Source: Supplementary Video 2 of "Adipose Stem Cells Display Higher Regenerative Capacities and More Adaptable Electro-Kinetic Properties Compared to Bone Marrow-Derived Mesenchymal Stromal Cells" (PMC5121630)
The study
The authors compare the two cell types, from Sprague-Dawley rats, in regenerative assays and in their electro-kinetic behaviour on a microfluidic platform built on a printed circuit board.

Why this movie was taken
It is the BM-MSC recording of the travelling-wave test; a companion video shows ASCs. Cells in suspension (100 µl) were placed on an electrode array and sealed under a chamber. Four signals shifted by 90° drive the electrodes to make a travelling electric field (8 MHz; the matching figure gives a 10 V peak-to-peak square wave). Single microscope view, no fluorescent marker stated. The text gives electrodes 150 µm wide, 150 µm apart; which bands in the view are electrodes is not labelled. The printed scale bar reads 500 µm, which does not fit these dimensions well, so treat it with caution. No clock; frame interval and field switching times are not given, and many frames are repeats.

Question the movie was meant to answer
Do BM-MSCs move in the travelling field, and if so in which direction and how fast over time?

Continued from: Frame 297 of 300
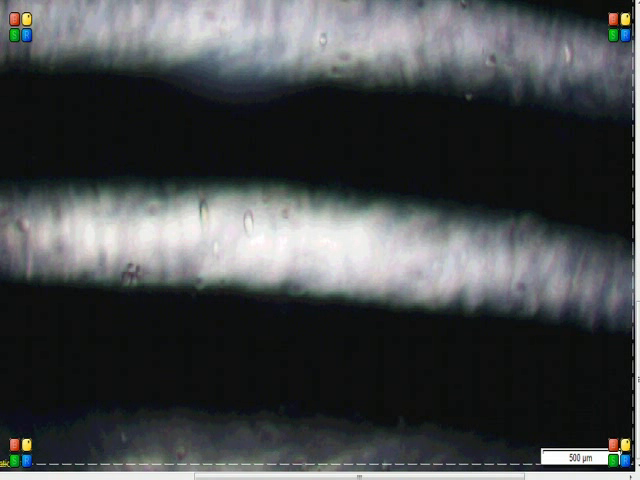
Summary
Suspended BM-MSCs act as conductive bodies wrapped in thin insulating membranes. A travelling field should polarize them, and the lagging dipole should push them along the array against drag. Clear, sharp-edged cells move together across the bands from frame 8 to frame 297, at roughly 3–5 µm per frame for the fastest (taking a band as 150 µm). They enter and leave dark gaps throughout, so electrode edges do not visibly hold them, and fast arrivals continue to the end. But transport is not one-way. From the first frames, faint, blurred bodies drift backward at about 0.3–1.3 µm per frame, and several are seen to come forward, slow, stop and retreat (frames 1–133, 39–296, and at the next band's edge 113–264). Forward speed falls steadily as outlines blur, so depth probably orders the motion. The motion looks passive. Fluid circulating in the sealed chamber, forward at one level and back at another, is the simplest reading, with any travelling-wave force added to it.

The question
Partly answered. BM-MSCs clearly move, mainly across the bands; most sharp cells share one direction, while a slower, blurred minority goes the opposite way. Whether the main direction is with or against the wave cannot be said, because wave direction is not marked. The forward stream shows no steady decline: central-band cells still reach about 3.8 µm per frame at frame 297. True speeds cannot be given, because frame interval and scale are uncertain and frames repeat; using the 300 µm spacing from one band to the next instead of the band's width would lower all values by about 15%. Nor does the movie prove that the field drives the motion. No switching is shown, and the return movement means bulk flow probably contributes, so a forward cell speed here should not be read directly as dielectric response.

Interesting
First, opposite motion at different focus (frames 1–53, 101–136, 164–297). Return flow is likelier than a reversed force on some cells, since blur deepens as bodies slow and sideways drift tends to reverse with forward motion. I am confident of the reversal, moderately of the flow. Inert beads tracked in depth, with the field off, on and reversed, would test it; electrothermal vortices form above electrodes in conductive media elsewhere (PMC6413218).

Second, cells on nearly the same path differ about fourfold in forward speed (frames 202–213). Height could explain this, but viability or dielectric differences within the BM-MSC population could too. The spread is clear, its cause is not; height-resolved tracking with a viability dye, plus single-cell electrorotation, would separate them.

Third, a touching pair stays together in transit (18–71), and a compact cluster lags single cells (291–297). Adhesion may hold such groups, and extra drag, height or weak polarization may slow them. Confidence is low, from few examples; compare dissociated and clustered cells at matched height.

